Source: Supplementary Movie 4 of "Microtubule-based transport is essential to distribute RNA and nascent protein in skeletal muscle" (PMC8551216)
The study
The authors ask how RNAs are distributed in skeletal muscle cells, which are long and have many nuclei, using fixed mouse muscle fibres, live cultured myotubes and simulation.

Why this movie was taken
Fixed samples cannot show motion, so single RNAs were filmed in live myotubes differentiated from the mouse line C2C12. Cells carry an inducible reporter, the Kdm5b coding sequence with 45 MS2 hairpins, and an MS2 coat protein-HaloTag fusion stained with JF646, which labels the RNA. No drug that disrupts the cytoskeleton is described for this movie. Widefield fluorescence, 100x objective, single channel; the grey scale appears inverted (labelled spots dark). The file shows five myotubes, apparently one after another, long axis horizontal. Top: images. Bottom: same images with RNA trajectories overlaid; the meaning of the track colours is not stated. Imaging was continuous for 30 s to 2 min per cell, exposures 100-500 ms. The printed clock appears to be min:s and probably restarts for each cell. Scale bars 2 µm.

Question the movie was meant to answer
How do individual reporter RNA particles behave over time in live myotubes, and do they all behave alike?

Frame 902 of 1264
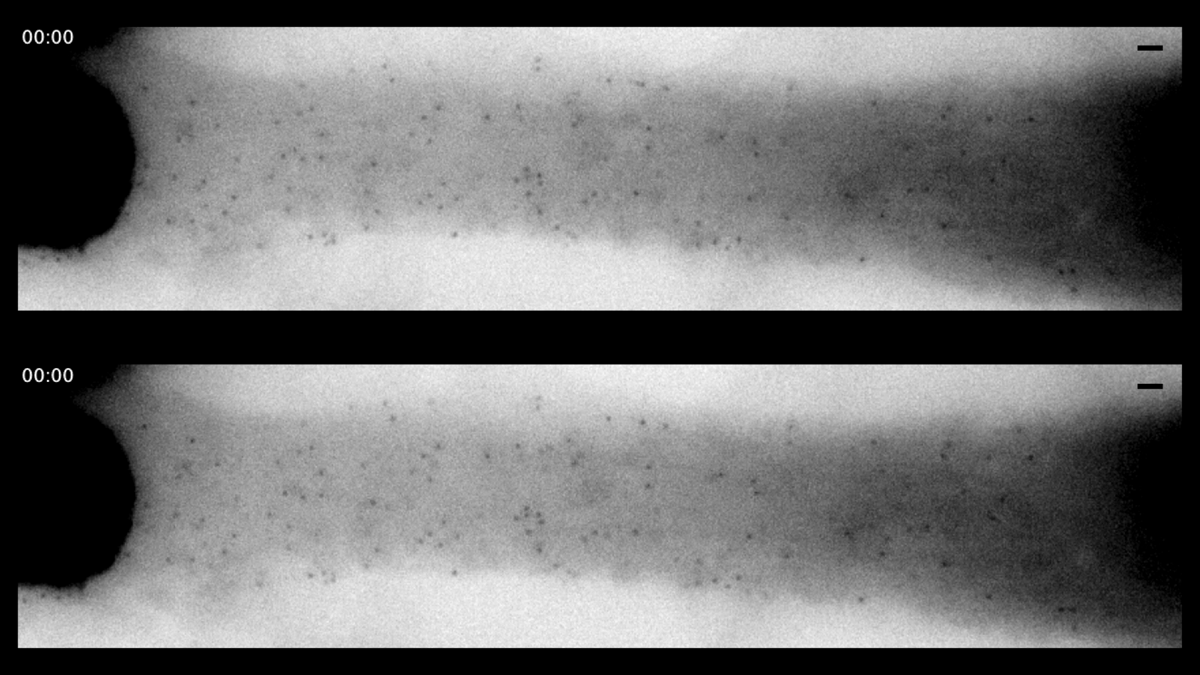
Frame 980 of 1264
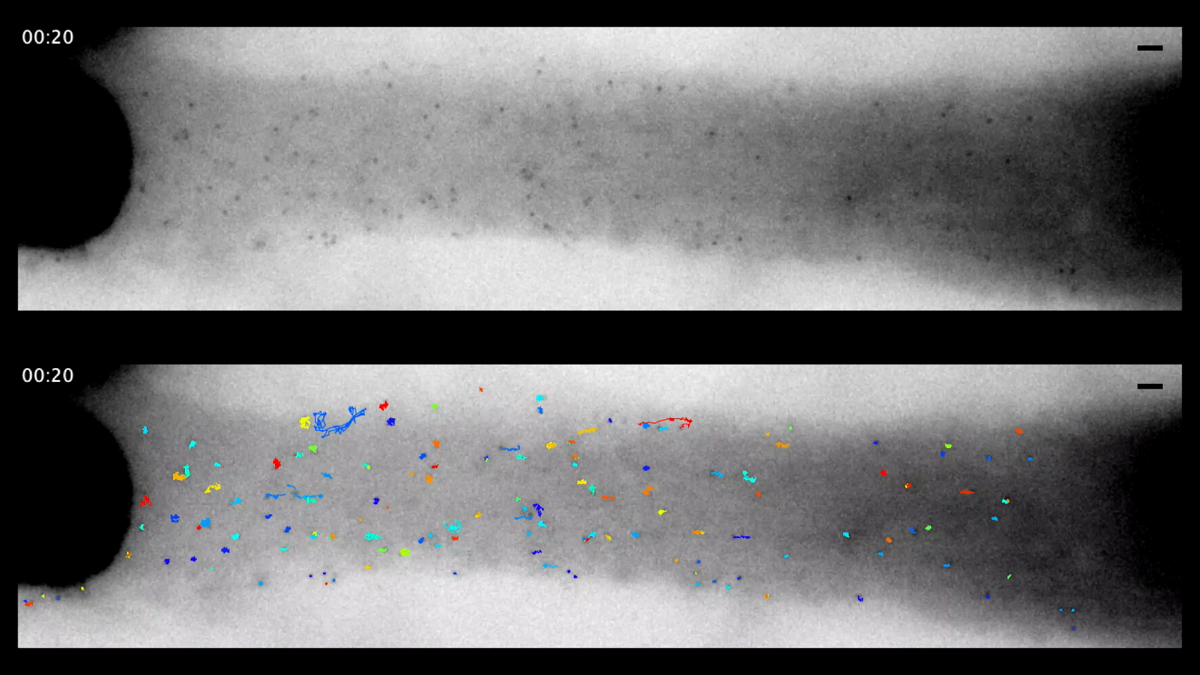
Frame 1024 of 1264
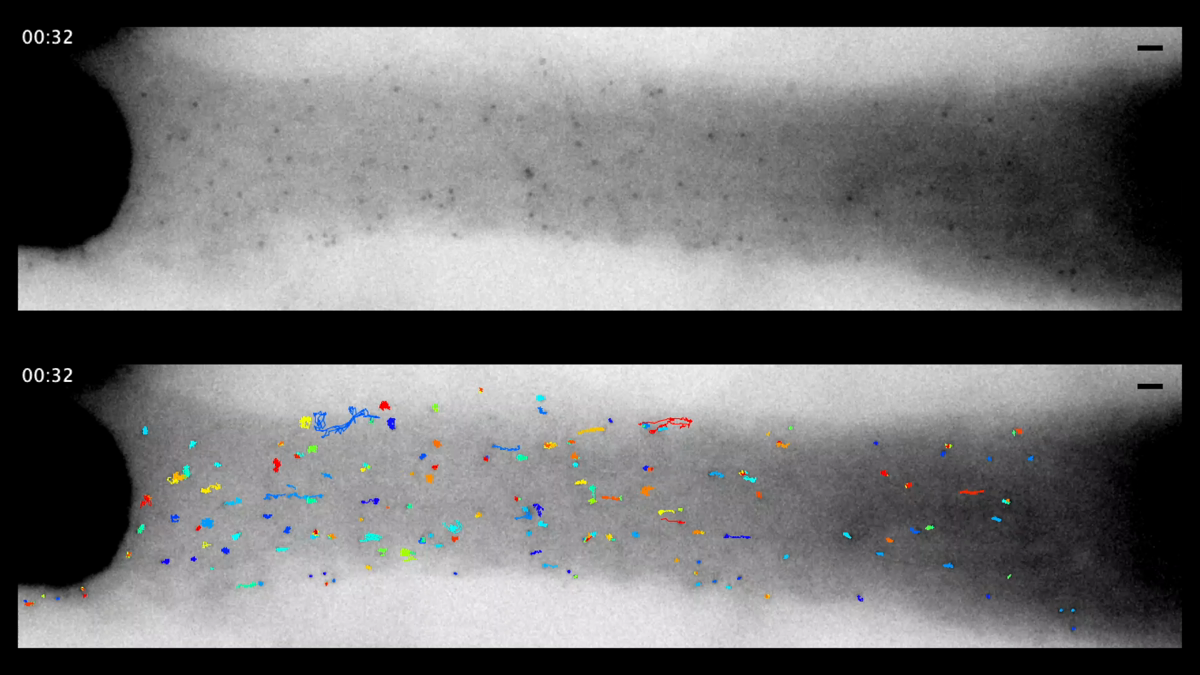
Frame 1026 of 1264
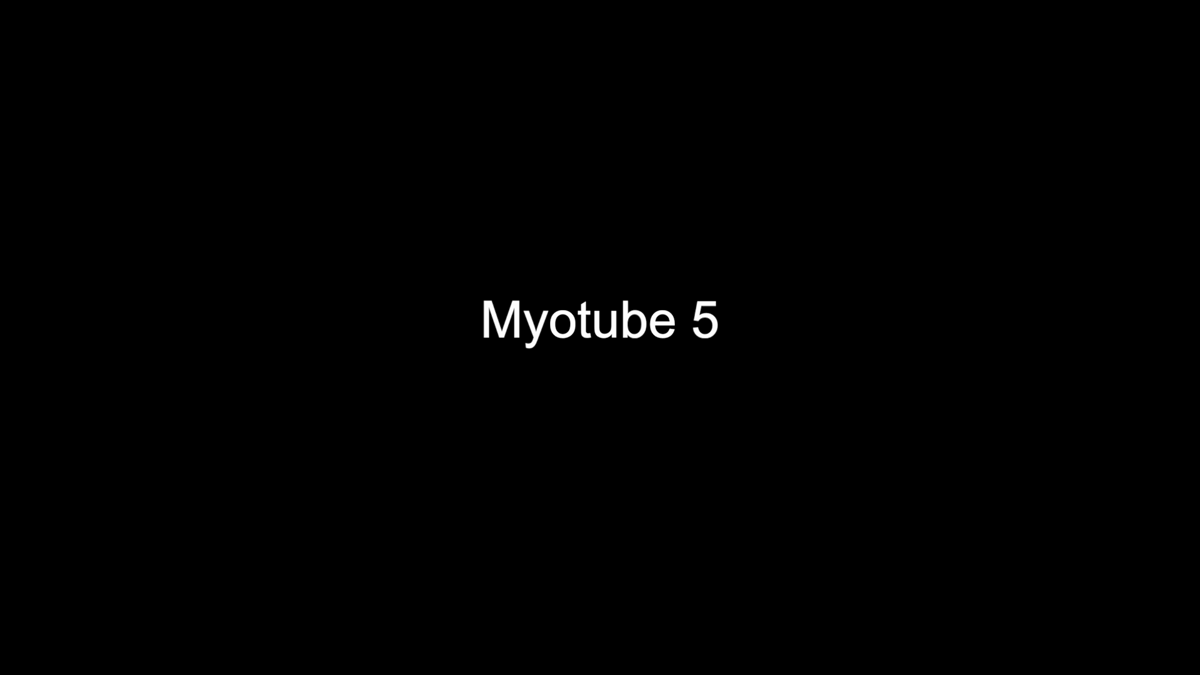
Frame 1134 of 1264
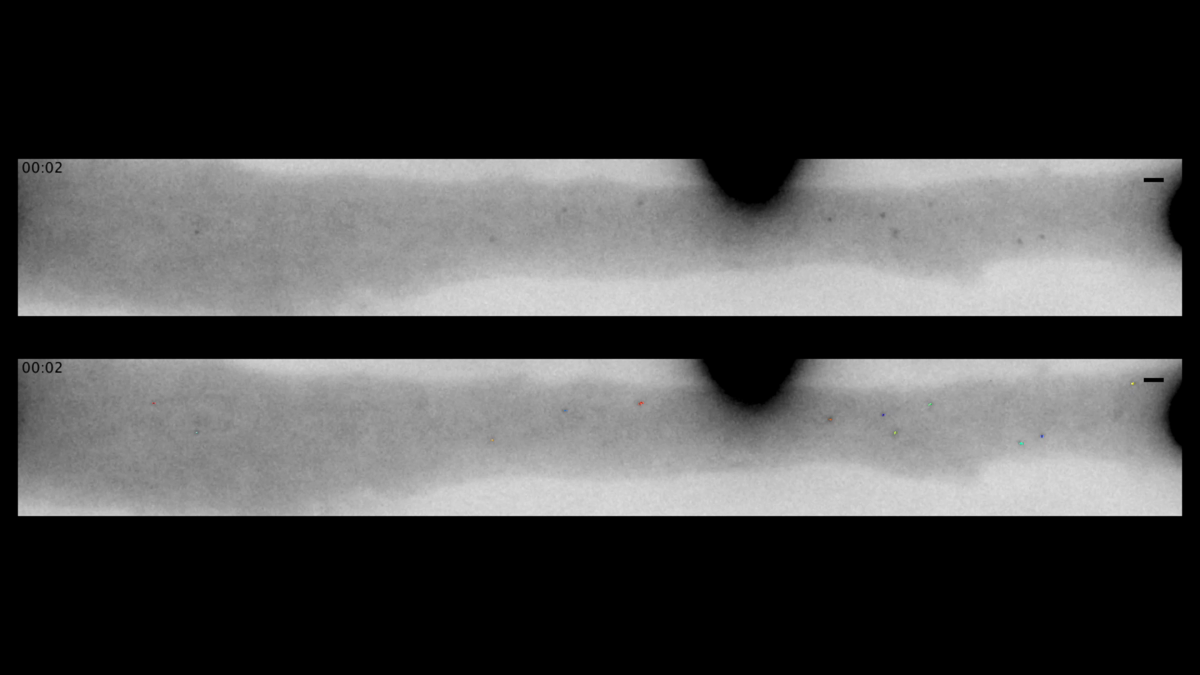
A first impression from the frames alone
A second slow one-way creeper: an RNA in the core lengthens its track from one end at nearly the pace of the crawler in myotube 5. Seen: this reporter RNA's track starts as a dot at about 2 s and stays short until about 16 s. It then lengthens along the cell axis to about 2 µm by 32 s, while its crosswise width stays a few tenths of a micrometre. Growth is mostly at one end and the other end hardly moves, so I estimate about 0.05-0.1 µm/s. The isolated RNA in myotube 5 crept at about 0.05 µm/s. Inference: slow directed creep may be a recurring mode, distinct from runs near 0.5 µm/s, for example a poorly processive motor complex, hitch-hiking on a slow organelle, or attachment to a sliding or growing filament. The estimate comes from track outlines and not from particle positions, and diffusion in a narrow channel could give one-sided growth by chance over 32 s.

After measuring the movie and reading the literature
A slowly creeping RNA, already named "crawling"
One RNA particle in a living muscle cell really does creep about 1.5 micrometres in half a minute, but the authors already name, measure and film this kind of motion as "crawling", and by itself this one path could still be chance.

In myotube 4 one reporter RNA near the darker end stays almost in place for about 15 s and then creeps along the cell until recording stops. The first reader inferred this from the drawn track. I localised the particle in the panel without overlays: one continuous spot that pauses and advances, 1.54 µm along the cell and 0.04 µm across it, mean 0.054 µm/s, never retreating more than 0.25 µm. The observation holds.

Alone, this particle does not prove directed motion. With its own step sizes, one-dimensional diffusion gives so large a shift in 2-4% of simulations, and 0.4-0.8% with so little retreat. It was picked from about 100 tracks, and 41% of its steps go backward. I put driven motion at about 75% for this particle.

The mode itself is better supported. In the same cell, 2 of 100 tracks pass a threshold corrected for 100 tests, where 0.05 are expected, and the myotube 5 crawler is matched by none of 20,000 simulations. Eight of 100 tracks move more than 1 µm along the cell and none across it; median drift is 0.06 µm, and creepers move both ways.

In nocodazole-treated cells the same tracker followed 94 spots in four myotubes for about 45-52 s. None crept beyond 1 µm; the single apparent case is a tracking jump between two still neighbours. It found at least 8 of 87 in untreated myotube 4. This agrees with the authors, who saw no directed motion after the drug. These are different cells, at coarser scale. My first report used the wrong movie for this test (the no-reporter control) and called it uninformative; that was an error.

The paper reports the finding outright. It divides directed RNA motion into processive runs (median 0.63 µm/s) and "crawling" (median 0.11 µm/s, up to 4 µm), which it calls a novel transport state, moving for only part of the recording. Figure 8E plots speeds and distances, Figure 9 uses crawling as a model state, and Movie 10 simulates it. The crawling clip of Movie 6 grows in step with the myotube 5 track (r = 0.999, nine time points): the reader's reference particle is almost certainly the authors' own example.

Seen: slow axial creep in two myotubes measured, and its absence with the drug. Untested: what drives it, whether weak motors, a slow carrier or a filament, and whether it is truly separate from slow processive runs. Myotubes 1-3 were not measured. Nothing substantial is new.

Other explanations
1. Chance axial diffusion. For: A alone does not survive choice from 100 tracks; 41% backward steps; only 8 of 100 tracks have p < 0.05 (5 expected). Against: 2 of 100 survive Bonferroni, the myotube 5 track gives 0 of 20,000, 0 of 94 with nocodazole. About 20-25% for A, under 2% for the class.
2. Stage drift or contraction. Against: median drift 0.06 µm, opposite directions. About 1%.
3. Linking two spots. For: it does happen; in Movie 7 the one apparent shift above 1 µm (7.9 px) is a jump between two stationary neighbours. Against for A: one continuous line in its kymograph. About 2%.
4. A slow or interrupted processive run. For: the authors' classes are threshold-based, and other tracks in the cell reach 0.42 µm/s over about 5 s. Against: A, B, C and the myotube 5 crawler peak at 0.11-0.18 µm/s over 5 s, below the processive median of 0.63. About 10%. Distinctness of the two modes was not tested by me.
5. Slow organelle, weak motors or moving filament: mechanisms within crawling, inseparable in one channel.

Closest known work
PMC8551216 (the source, opened): same movie, same mode, named, quantified, filmed, tested with nocodazole. Differs only in convention: they give the peak speed over 10 points, I give track means (0.05-0.08 µm/s) and 5-s peaks (0.11-0.18 µm/s). Nothing is left as new except a count of opposite directions in one cell.
PMC10256740 (passages opened): MBNL granules, directed at 0.84-1.10 µm/s in neurons and anchored in C2C12 myoblasts, plus MS2 reporter RNA in myoblasts; no slow crawling class in the passages read.
PMC9481926 (search result only): mRNA moving with mitochondria in axons.
PMC8394768 (search result only): slow and fast endosomes, no RNA.

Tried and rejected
Correction to my first report: I took folder other8 for nocodazole; checks show that it is Movie 5 (no reporter), and nocodazole is other10. The statement that nocodazole was uninformative was wrong and is replaced by checks. I had also said that Movie 10 was opened; it was opened only at a check.
Drift: rejected. 1D diffusion: rejected for the class, not for A alone. Nocodazole details: scale 11, 5.5, 6 and 5.5 px/µm; largest net axial shifts about 0.28, 1.4, 0.8 and 0.24 µm; the 1.4 µm is a jump to a neighbouring still spot, and the 0.8 µm ones lie in faint, crowded spots. The weaker resolution and fewer spots per cell in Movie 7 limit this control. One attempt failed on memory.

